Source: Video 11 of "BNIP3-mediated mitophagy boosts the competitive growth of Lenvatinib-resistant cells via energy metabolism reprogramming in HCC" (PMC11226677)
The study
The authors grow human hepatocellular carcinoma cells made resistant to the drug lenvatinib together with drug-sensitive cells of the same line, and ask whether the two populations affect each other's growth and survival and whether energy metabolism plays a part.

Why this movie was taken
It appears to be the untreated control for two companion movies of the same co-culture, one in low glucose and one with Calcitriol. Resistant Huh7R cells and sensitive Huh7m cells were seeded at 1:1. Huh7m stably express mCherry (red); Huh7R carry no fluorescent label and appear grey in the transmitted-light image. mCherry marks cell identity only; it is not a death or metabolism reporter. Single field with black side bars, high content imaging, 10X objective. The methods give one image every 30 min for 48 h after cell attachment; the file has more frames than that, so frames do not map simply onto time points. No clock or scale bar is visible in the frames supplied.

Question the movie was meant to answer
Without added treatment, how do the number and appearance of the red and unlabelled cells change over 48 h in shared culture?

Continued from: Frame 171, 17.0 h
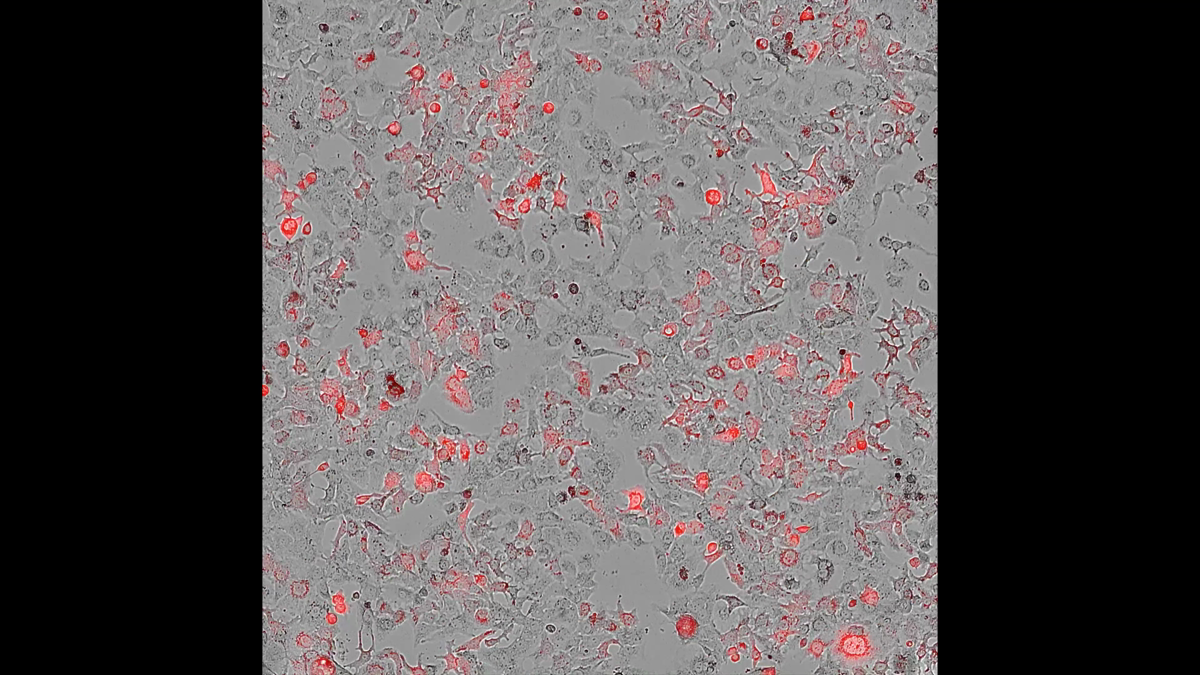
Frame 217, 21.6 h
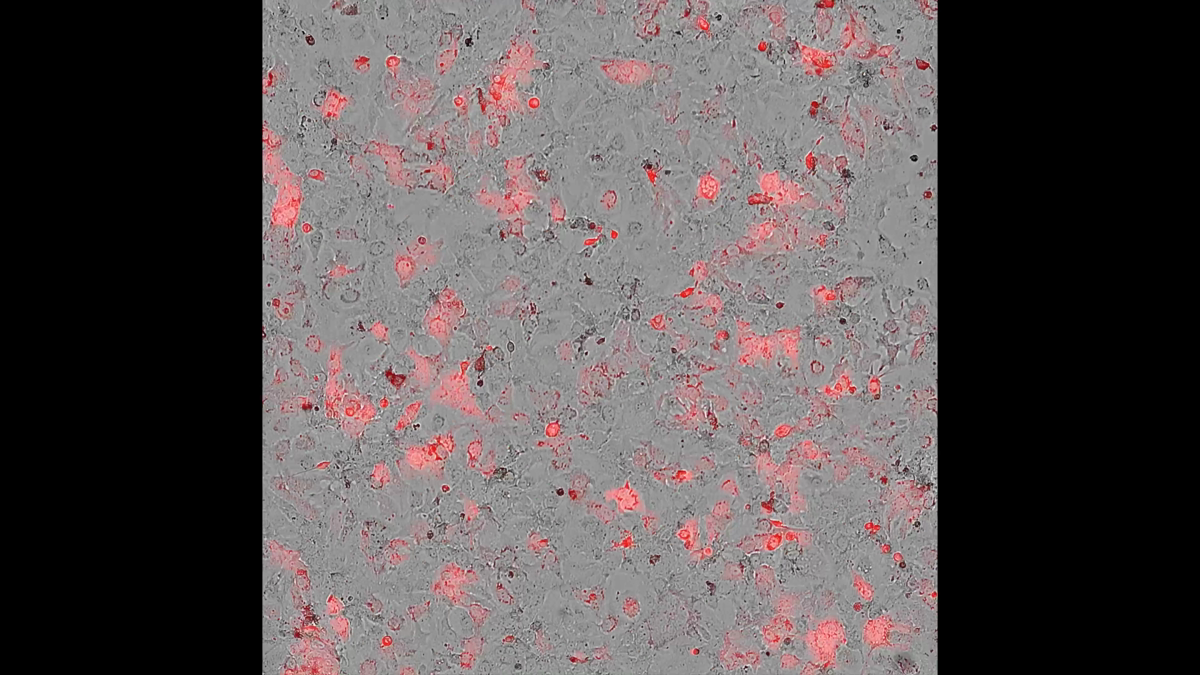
Both giant Huh7m cells now go through what look like multipolar divisions. The sphere low in the field, right of centre, is lobed by 17.5 h and shows about four compartments parted by clefts at 18.0-18.5 h, which flatten in place until their borders are hard to see by 21.5 h. Full separation is therefore uncertain; giant polyploid cells in other tumours can divide nuclei without cytokinesis (PMC9957731). The second giant cell rounds by 17.8 h on retraction fibres, is several-lobed by 19.0 h and flattens into two or three bodies; two large Huh7m cells there at 21.6 h are probably its daughters. Smaller divisions finish too: the round upper-left Huh7m cell is a pair at 17.5 h and spread by 19.0 h, and the lower-left cluster re-spreads as two daughters, so it was not fragmenting.

Until 21.5 h open substrate shrinks while Huh7m cover stays near 23% of the field, so unlabelled cells probably do most of the filling. At 21.6 h the layer is suddenly almost closed. The companion movies, including Huh7m grown alone, jump at the same point, so this is an interruption of the imaging run with an unknown time missing, not a response of this culture. Signal scaling changes as well, so brighter mCherry is not Huh7m gain.

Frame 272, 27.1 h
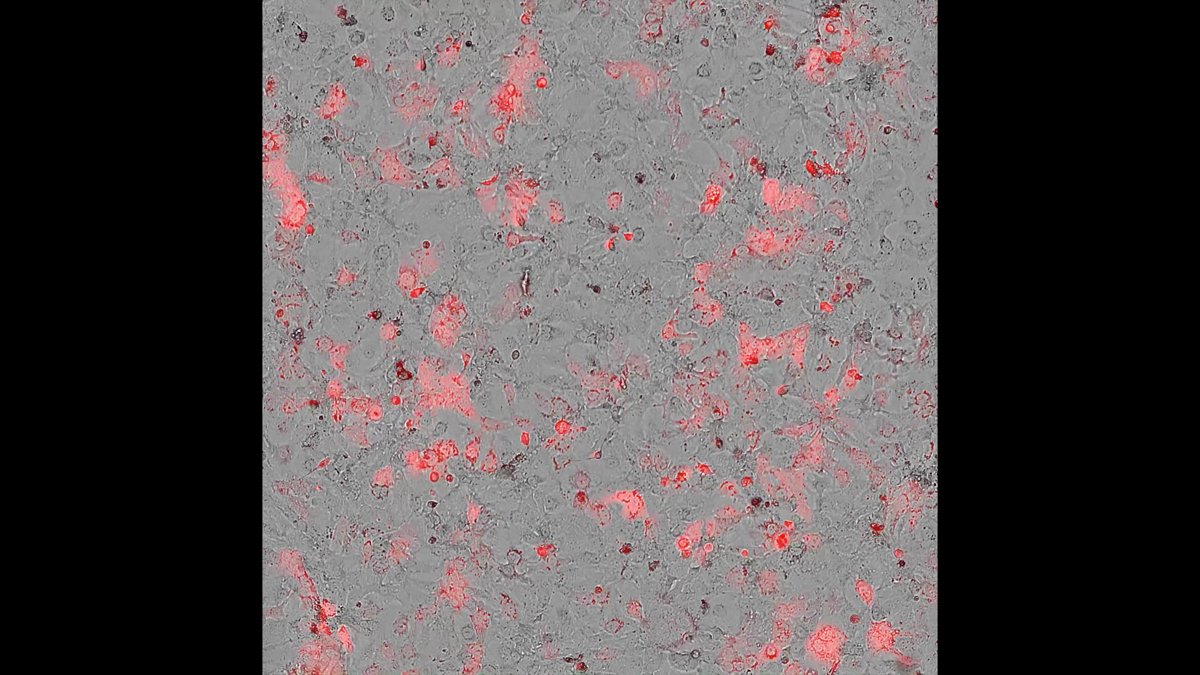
The co-culture is now behaving like a crowded layer: most attached cells hold their places while a looser set of compact cells keeps turning over. Broad Huh7m patches persist throughout. The patch right of centre draws in its upper and lower edges between anchored corners, probably because actomyosin tension pulls against adhesions as neighbours crowd it. Unlabelled cells radiating from a central point lose that arrangement by about 23.4-24.4 h, so the layer can still rearrange.

Compactness has several meanings here. A bright Huh7m cell below centre stays round throughout, too long for ordinary mitosis, suggesting arrest, poor adhesion or early death. Another pair near upper-central debris stays compact until 26.2 h without re-spreading, whereas other dark or round bodies come and go, as loose or dying cells would.

The two large Huh7m cells low on the right remain undivided. This gradual change supports missing time before 21.6 h, and neither population clearly gains.

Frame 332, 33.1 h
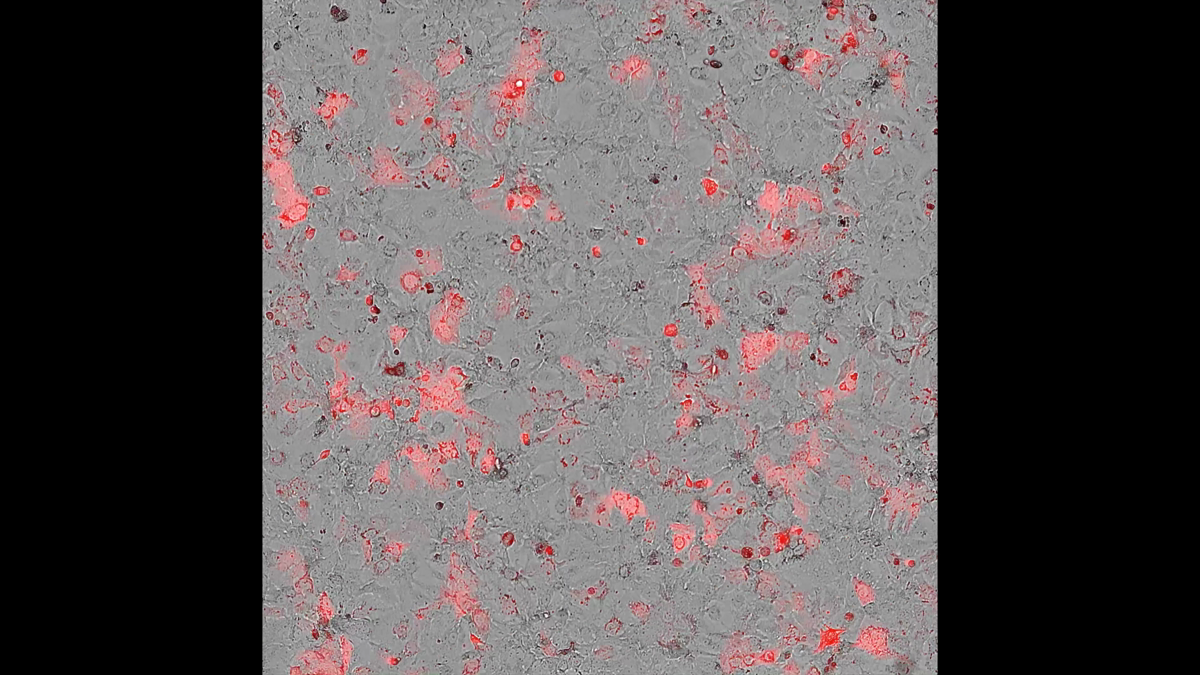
Several Huh7m cells now contract without producing recognisable daughters, so compactness increasingly looks like failing adhesion or death rather than ordinary mitosis. One of the two giant cells low on the right pulls in by 28.1 h, and it stays bright, pointed and undivided through 33.1 h. Its persistent tips suggest retraction against remaining adhesions, although an abnormal polyploid mitosis is possible. The long-rounded cell below centre turns ragged at 31.1 h and its bright body is gone by 32.1 h, which supports the earlier suspicion of early death, through detachment or lysis.

Other cells recover: right of the bottom centre, a compact Huh7m cell flattens into a polygon by about 31 h. The anchored patch right of centre shortens toward one side after 31.1 h, as if its far adhesions released.

Dark, weakly mCherry-positive bodies collect nearby late on, probably dying cells. Crowding, nutrient depletion or competition could contribute, but Huh7R deaths are harder to see without a label, so selective Huh7m loss isn't established.

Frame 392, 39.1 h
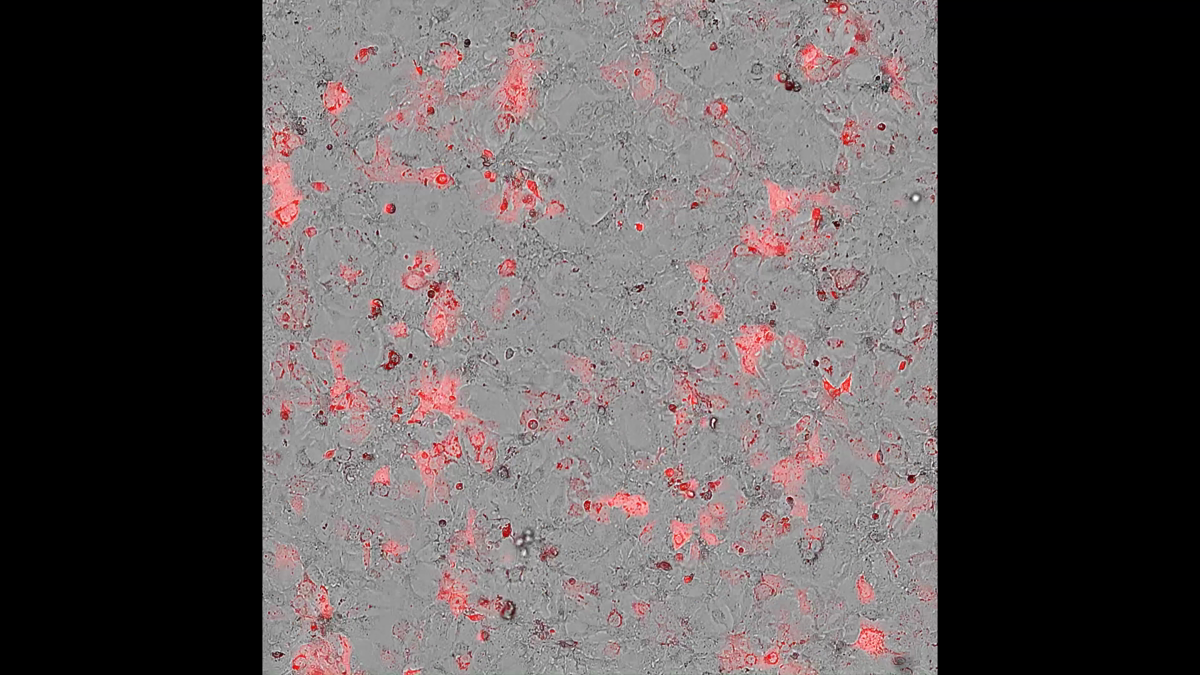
Huh7m cells are now separating into those that die and those that contract yet recover. The giant cell low on the right, pointed and bright through 35.1 h, turns ragged at 36.1 h and is gone by 37.1 h without visible daughters. That favours death and detachment over prolonged mitosis, while its flat giant neighbour survives. Two compact Huh7m cells, one right of centre and one above it, also vanish, by 34.1 and 36.1 h.

Contraction can still reverse: a spread Huh7m cell in the upper left pulls in by 36.1 h, leaving thin attached strands, rounds at 37.1 h and spreads again by 38.1 h. Mitosis is possible, but two daughters cannot be resolved. Near the right edge, another becomes a sharp-cornered V, probably actomyosin tension against a few remaining adhesions.

Out-of-focus bodies at 39.1 h are probably loose dead cells above the layer. Broad Huh7m patches and the unlabelled layer persist, so Huh7m attrition is visible, but selective elimination by Huh7R is not established.

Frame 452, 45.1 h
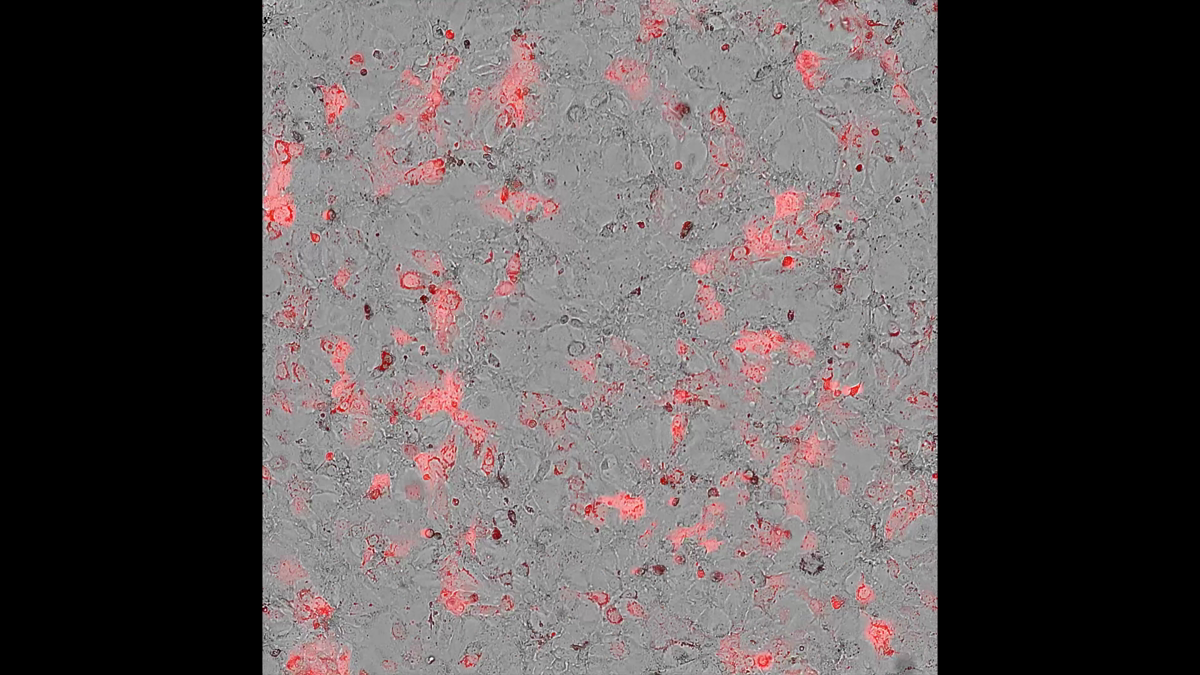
Huh7m cells are still being lost one by one, but the broad attached patches hold. Right of centre toward the edge, a flat Huh7m cell contracts into a bright, ragged body by 40.1 h and stays compact for about four hours without forming daughters. At 44.6 h it has shifted by about its own width with its mCherry still bright, and it is gone by 45.1 h. That course favours loss of adhesion and detachment over mitosis, and the retained mCherry suggests it came off largely intact rather than lysing in place. A smaller compact Huh7m cell near the right edge disappears by 42.1 h, and bright cells in a cluster below and right of centre give way to darker bodies.

Contraction isn't always fatal. The V-shaped cell keeps its brightness and pointed tips throughout, probably held by a few adhesions under tension, and a triangular Huh7m cell near the dying cluster seems to flatten again.

A vacuolated, unlabelled cell low on the right collapses into a dark clump at 45.1 h, so Huh7R cells may be dying too. The out-of-focus bodies seen at 39.1 h soon vanish, supporting loose material. Selective Huh7m elimination remains unproven.

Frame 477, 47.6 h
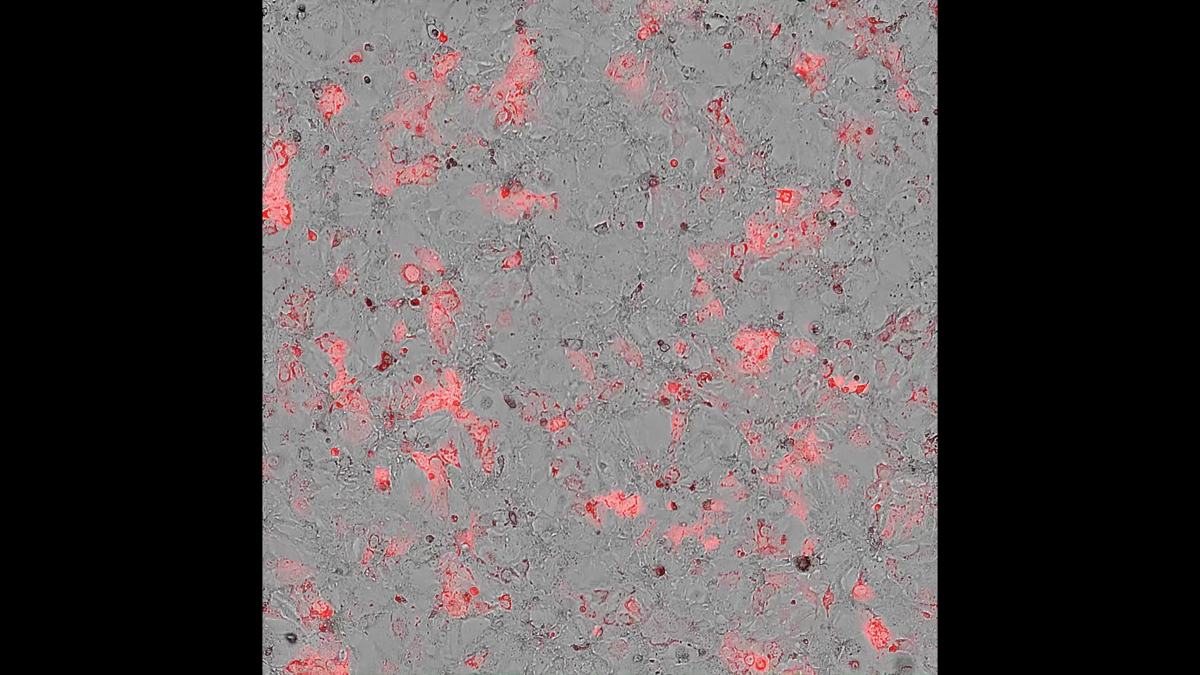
The crowded layer ends this interval still remodelling, with contraction, recovery and death side by side but no collapse of either population. The vacuolated, unlabelled cell low on the right condenses from a ragged ring into a small dark body by 46.4 h and stays in place without re-spreading. That strengthens the case for death, so losses probably aren't confined to Huh7m.

Among Huh7m cells, the long, dim patch in the lower right narrows and becomes star-shaped by 46.4 h, while a bright patch above it gathers into a compact triangle by 46.8 h. Actomyosin tension between anchored points probably drives both. A small compact Huh7m cell near the giant survivor draws out into a spindle by 47.2-47.6 h, so adhesion can still recover. The giant cell itself persists.

Loose dark bodies still come and go. Many Huh7m patches survive among unlabelled cells, so the baseline shows Huh7m attrition without clear elimination; relative growth needs counts.

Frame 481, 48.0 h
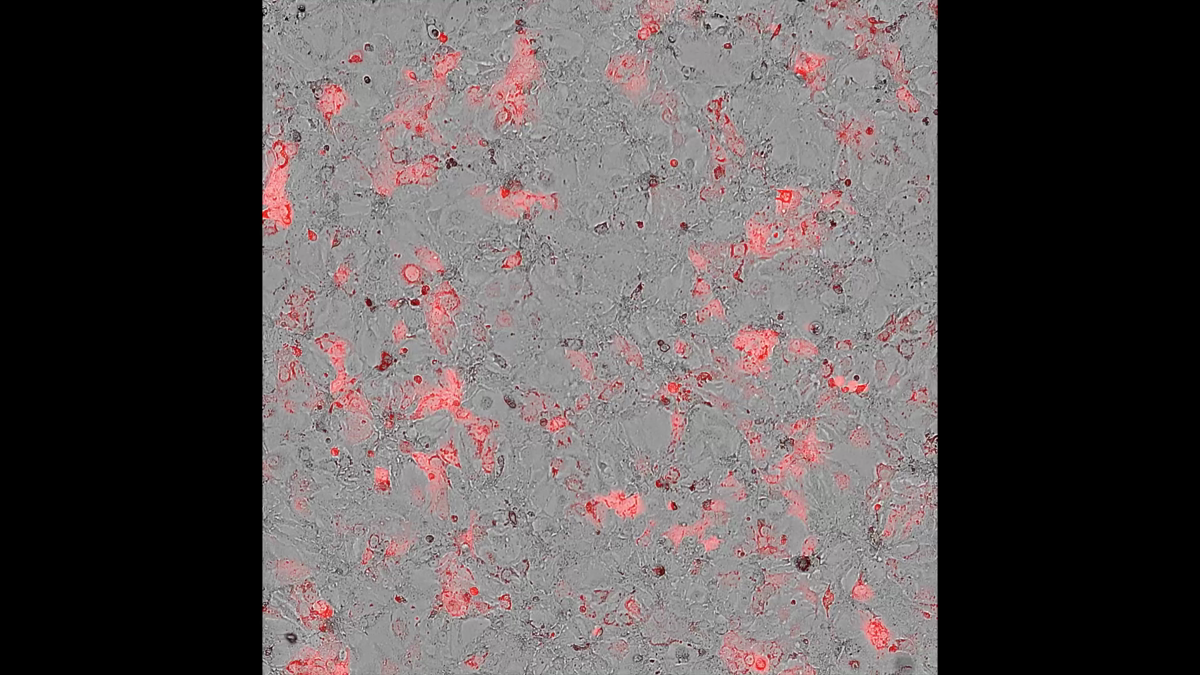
The recording ends without a new look at the culture: this last interval repeats the image recorded at 47.6 h, so neither Huh7m nor Huh7R cells could be seen to divide, re-spread, move or die. The star-shaped Huh7m patch, the compact triangle above it, the newly formed spindle and the collapsed unlabelled cell low on the right all keep their outlines for that reason alone, and their stillness says nothing about adhesion, tension or death.

What this final image does give is the end state. The untreated co-culture finishes as a crowded, mixed layer in which unlabelled cells form most of the sheet, Huh7m survive as separate patches, and dead material is scattered among them. Some Huh7m loss occurs without treatment, but whether Huh7R cells cause it, or outgrow Huh7m, needs cell counts and each line grown alone.

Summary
Huh7 cells proliferate by cycles of adhesion, mitotic rounding and re-spreading, and both populations do this in one shared space. At 0 h, Huh7m and Huh7R cells are intermingled single cells and small islands on largely bare substrate. By 6.5-17 h both crawl, link into sheets and divide: a Huh7m cell rounds, splits and re-flattens at 2.5-6.5 h, and many labelled and unlabelled cells do so between 6.5 and 19 h, while a few cells of both kinds probably die. Gaps remain until 21.5 h, when an abrupt jump leads to a nearly closed layer. The companion movies jump at the same point, so imaging was interrupted there and later times count from an unknown restart. From then on space is limited: clear divisions are hard to find, and contraction, recovery and loss dominate. Several Huh7m cells contract and disappear between 32 and 45 h without visible daughters, and an unlabelled cell collapses at 45-46 h. At 48 h a continuous, largely unlabelled layer surrounds surviving Huh7m patches and scattered dead material.

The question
Partly. Both populations change from separate, angular cells (0 h) to networks with gaps (11.0 and 17.0 h), then to a crowded thin layer (33.1 and 48.0 h). For number, area is a rough guide. Huh7m cover about 20% of the field at 0 h and 24% by 11 h, then stay near 23% to 21.5 h while unlabelled cells fill the gaps. After the interruption, on a different signal scale, Huh7m cover drifts from 30 to 28%. It is also flat in a second untreated Huh7R co-culture (18 to 17%), but rises when Huh7m share the dish with unlabelled Huh7 (28 to 39%) or grow alone (24 to 35%). So Huh7m stop expanding late beside Huh7R, and crowding alone is a poor explanation, since the Huh7 mixture is equally closed. These are single fields, area is not cell number and dim Huh7m can pass as Huh7R, so slower division, selective death and suppression cannot be told apart.

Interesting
First, surviving Huh7m cells end in coherent patches (33.1 and 48.0 h), although they began interspersed. Huh7m mixed with unlabelled Huh7 also end in patches, so resistant neighbours are not needed; clonal growth, like-with-like adhesion and flatter cells could all contribute. The pattern is fairly certain, the cause is not. Multicolour lineage labels would test it.

Second, two giant Huh7m cells both rounded (16.1 and 17.8 h) and became several-lobed (about 18 and 19 h), which suggests multipolar division of polyploid cells. The first flattened as a cluster whose borders faded, so cytokinesis may have been incomplete. One of the large cells present afterwards contracted at 28-29 h and vanished by 37 h; the other survived to 48 h. Confidence is moderate, with few cells. A nuclear H2B reporter and DNA-content measurement would test it.

Third, late contraction has two outcomes, recovery (36-38 h) or hours of compactness then loss (40-45 h). A reversible, stressed state is possible, with low to moderate confidence. Caspase-3/7 and ATP reporters, with medium replacement, could show what decides survival.

